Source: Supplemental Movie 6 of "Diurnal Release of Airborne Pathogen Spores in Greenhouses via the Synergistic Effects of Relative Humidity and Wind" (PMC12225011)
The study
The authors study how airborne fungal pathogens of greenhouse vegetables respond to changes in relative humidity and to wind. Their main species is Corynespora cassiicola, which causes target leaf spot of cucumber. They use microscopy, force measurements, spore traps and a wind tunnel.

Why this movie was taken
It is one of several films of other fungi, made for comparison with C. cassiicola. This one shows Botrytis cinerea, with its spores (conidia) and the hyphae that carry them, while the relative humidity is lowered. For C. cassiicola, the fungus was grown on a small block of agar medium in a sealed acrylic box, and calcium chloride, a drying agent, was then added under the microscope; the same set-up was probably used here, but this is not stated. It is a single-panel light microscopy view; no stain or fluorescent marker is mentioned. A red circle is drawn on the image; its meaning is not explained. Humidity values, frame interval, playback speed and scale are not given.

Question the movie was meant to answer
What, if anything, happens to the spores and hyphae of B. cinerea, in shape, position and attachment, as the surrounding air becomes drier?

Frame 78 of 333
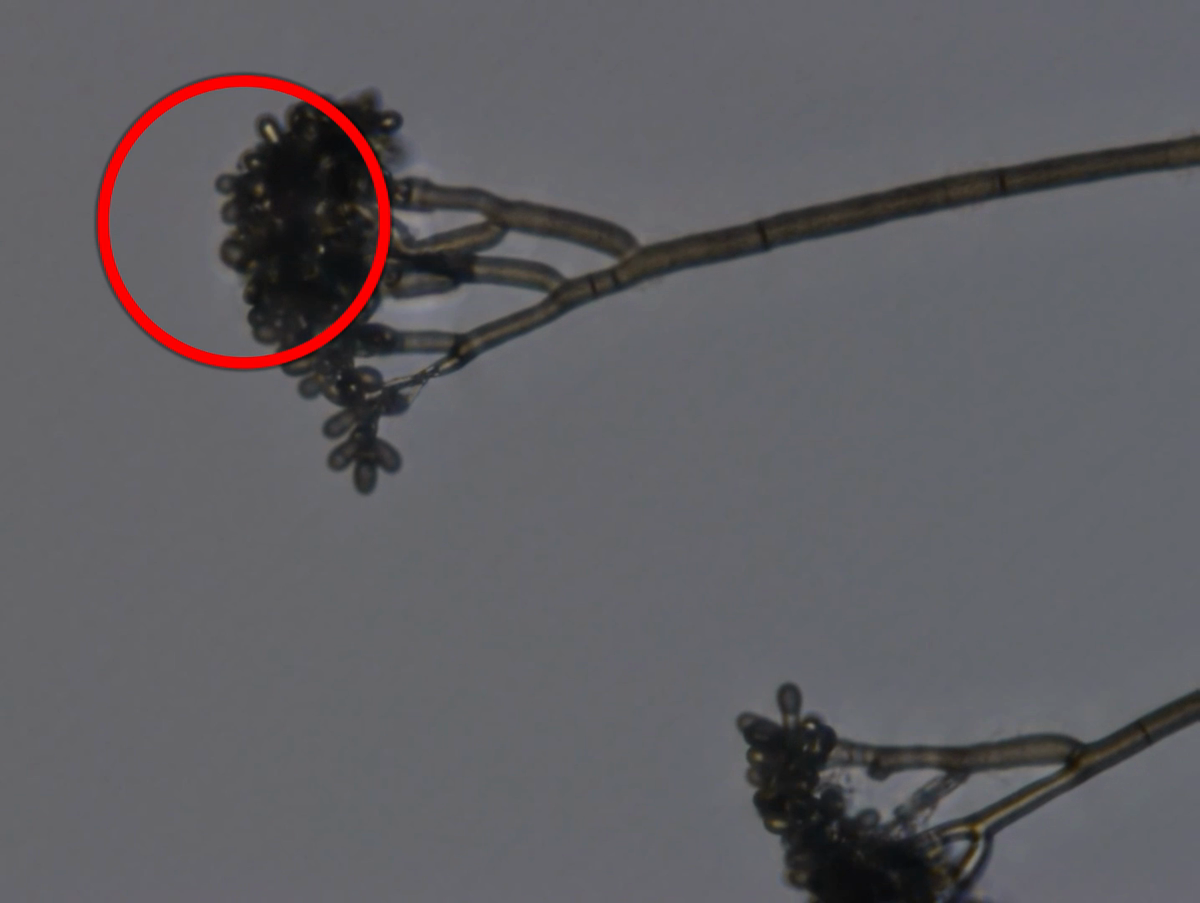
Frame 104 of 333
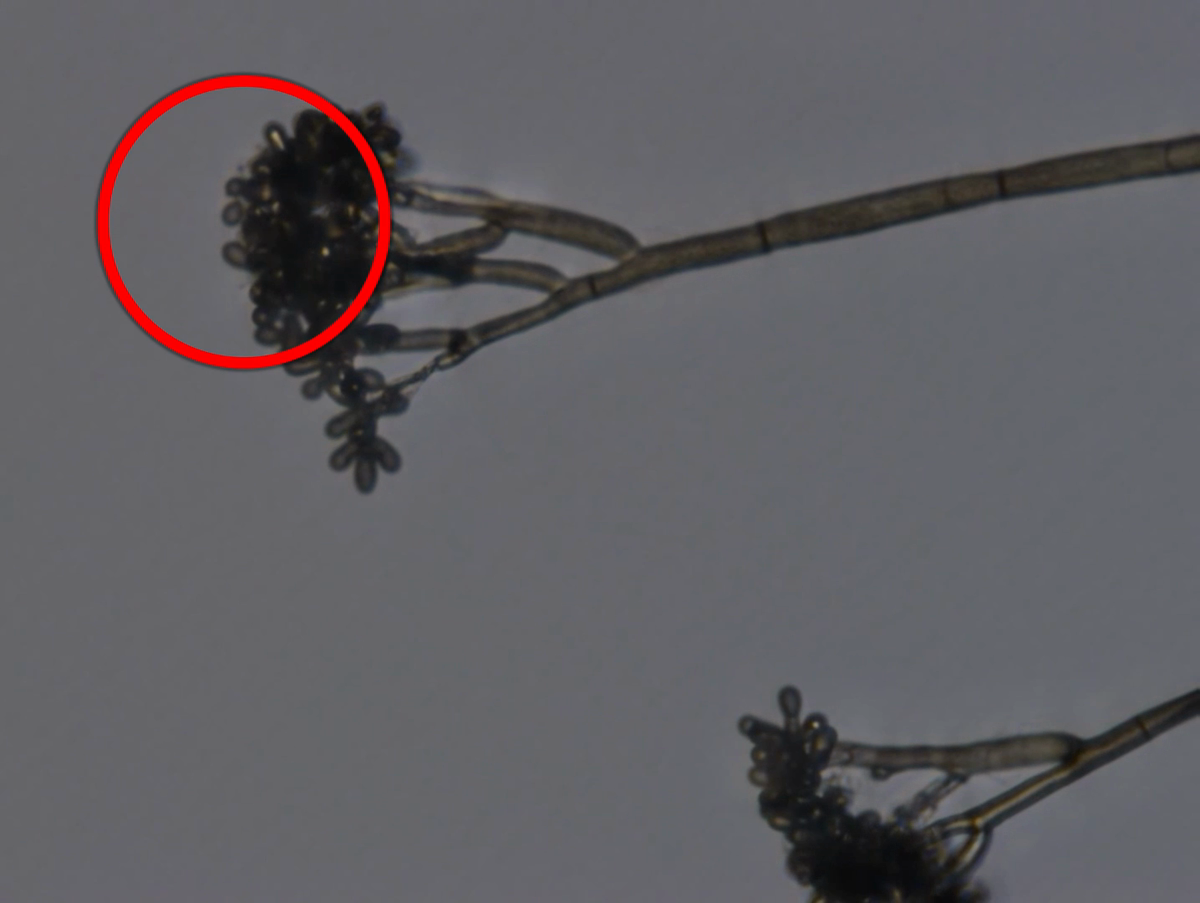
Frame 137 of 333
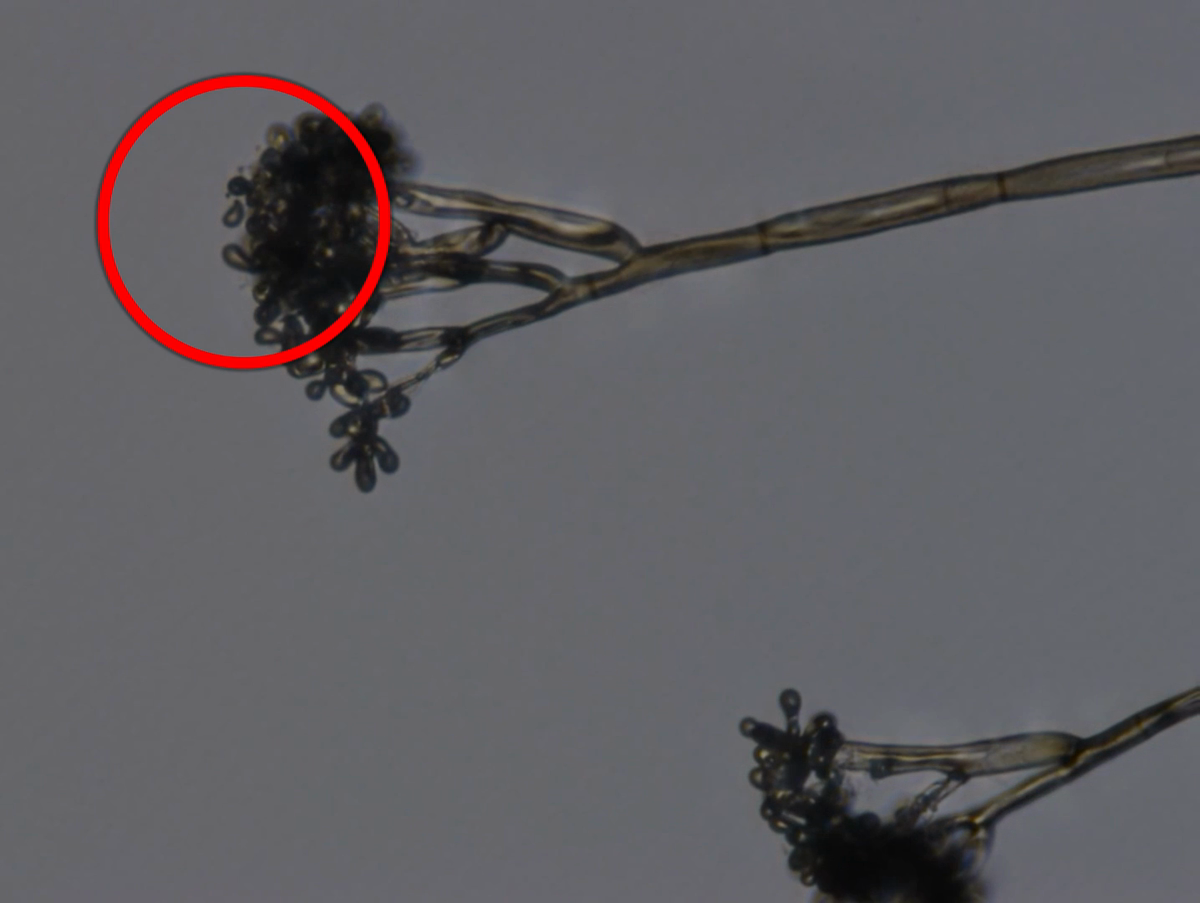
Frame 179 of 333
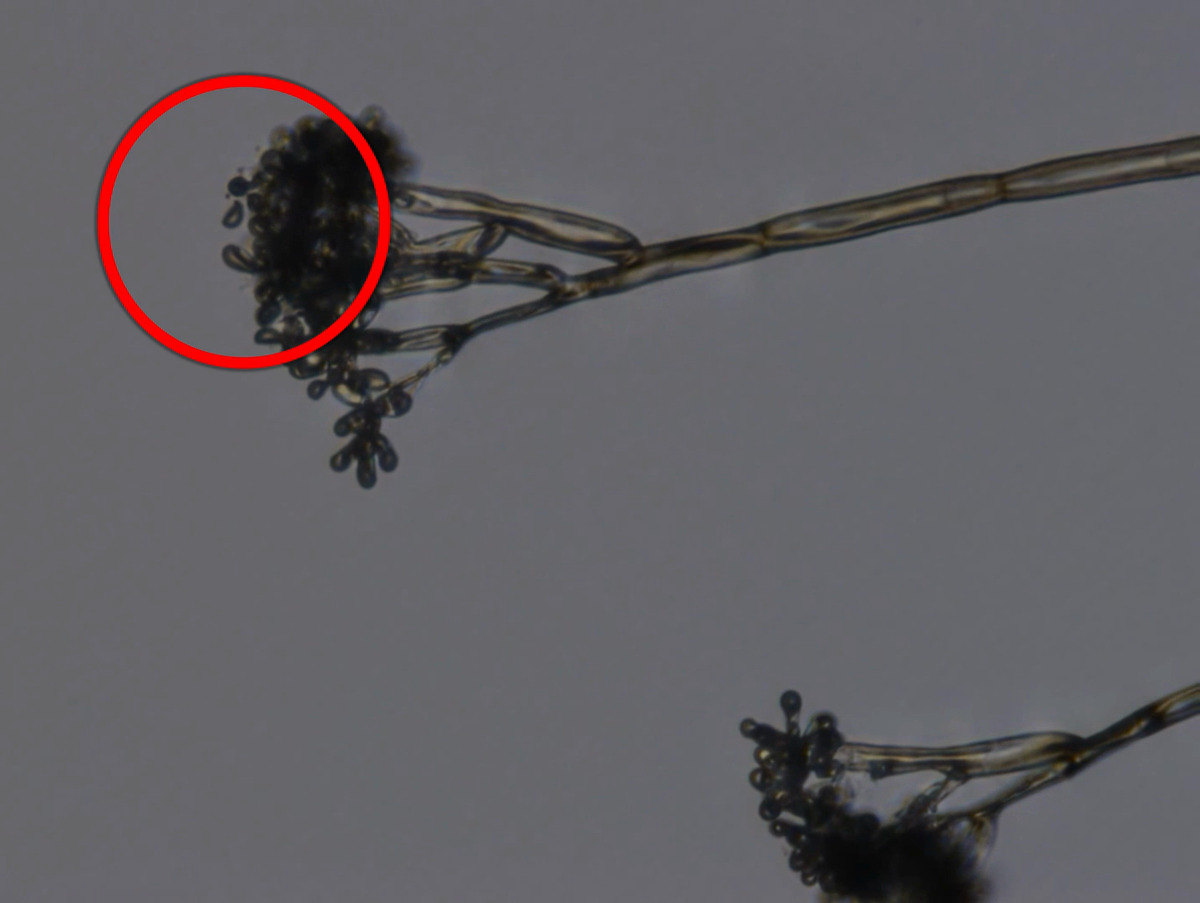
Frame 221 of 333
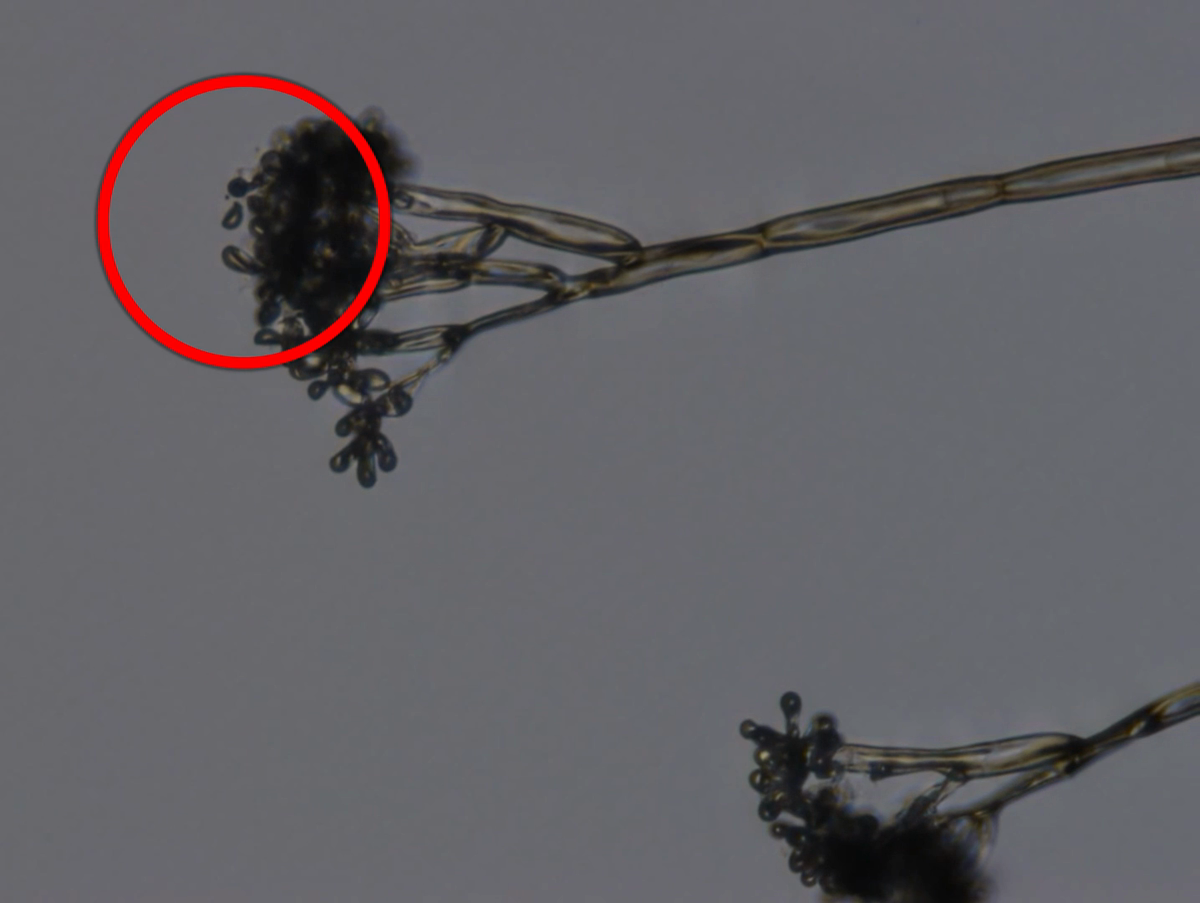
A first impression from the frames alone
One oval conidium stays put while its head shrinks away from it. Seen: the oval touches the head at first. A gap then opens and widens to near-background clarity, while the spore barely moves. It keeps its place to frame 333. Inference: the spore was not thrown off. The carrier retreated from something already held in place, perhaps by a chamber surface, or an unseen denticle still holds it. If passive withdrawal can part a denticle in still air, shrinkage itself would be a release force. If a surface held the spore, the film would overstate release in open air.

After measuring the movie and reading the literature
Spore stays put while drying fungus pulls away
As the grey mould dries, one spore (one event in one film) keeps its place while the nearby edge of its shrinking spore head draws back, and two sister films of other moulds show spores parted in a similar way while held on a surface, but whether a surface holds this one was not tested.

What cannot be settled comes first. Whether a chamber wall holds this Botrytis spore needs a focus stack, an air pulse, or heads kept clear of walls; none can be run on the file. One spore in one head was counted.

The observation itself holds. As the head dries, the edge behind one outer conidium retreats 7.6 px between frames 105 and 179, while the spore's outer edge moves 2 px. The gap brightens from 0.51 to 0.95 of background, then to 1.02. Blurring a later frame does not recreate the closed gap, so refocusing is not the cause. Afterwards the spore only follows the drift of the view.

Several measurements limit the reading. The retreat is local: a patch deeper in the head hardly moves. Two neighbouring spores that still look attached stand still as well, so staying put does not prove detachment. The spore's tapered end points to a round neighbour, and that narrow gap never clears fully (0.90-0.94). A fine tether is therefore possible, and release itself is unproven here.

Other films show why a wall is plausible. In the Corynespora film, droplets lie in the spores' focal plane; their dried dots drift, the single separated spore drifts with them, and the broken stub shrinks back about 15 px in x and y. In the Cladosporium film one head drops out of focus and leaves sharp chain fragments; 5 of 6 tracked chains move by 1 px or less, and the sixth track was lost. Curvularia and Alternaria show separated spores that stay, by eye only. So separated spores stay put in 4 of 5 other movies, but a holding surface is indicated in only 2 of 5. For the Botrytis spore I put the wall at about 55%, a hidden tether at about 33%.

The paper calls the event release, with spores turning about their attachment and the fungus barely moving. Figure 2J shows two small stills that do not resolve the point. The passages read do not mention wall contact. The supplement's images, including the chamber and the Botrytis junction SEM, could not be opened. The nearest opened outside paper shows Botrytis conidia sitting on inert surfaces, without drying or detachment; older liberation studies were out of reach.

What is left as new is a caution: in at least two of these films the fungus draws back from spores or chains that a surface appears to hold, and the Botrytis film may be a third. Such films do not show that shrinkage frees spores into open air. The paper's spore counts were not examined here and may stand on their own.

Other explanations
1. Spore still tethered by an unresolved denticle, or belonging to the round neighbour's branch (about 0.33). For: tapered end points at that neighbour; narrowest gap 0.90-0.94; neighbour and spore move together after 179. Against: no thread resolved; the gap towards the head reaches 15-17 px. This also means 'release' itself is unproven here. 2. Electrostatic or capillary holding without a wall (about 0.08). For: dry conidia can cling to each other. Against: satellite and speck have no visible support. 3. Focus change reveals an old gap (about 0.03). Against: stable edge width and blur test. 4. Active ejection (about 0.01): the gap opens gradually, with no jump.

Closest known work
Nearest opened: PMC12225011, the source. Same: this event, called release. Different: it does not report a fixed spore with a retreating head edge, nor wall contact. What is left as new is that reading of the films. Next: PMC9000080 (passages opened): B. cinerea conidia scattered dry onto natural and synthetic surfaces and tested for wash-off. Same: these conidia sit on inert surfaces. Different: no attached heads, drying or detachment. Abstract only: PMC3032640 (conidial hydrophobicity) and PMC9785730 (powdery mildew conidial release), a check. The classic dry-air liberation literature was not reachable and is untested.

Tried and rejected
Step-updating tracker froze drift after frame 150 (integer rounding); replaced by fixed templates. Branch-node and lower-cluster tracks failed (scores 0.2-0.8). Whole-spore thresholding fails before frame 145; row profiles used. Movie 7 'small_pair' and early 'chain_low' tracks lost. Movie 1 third dot patch is the fixed red ring, discarded. Blur test rejected focus as cause. Profile values before frame 105 are unreliable. The second Botrytis head was not searched systematically for other separated spores. About every third frame is a near-duplicate.

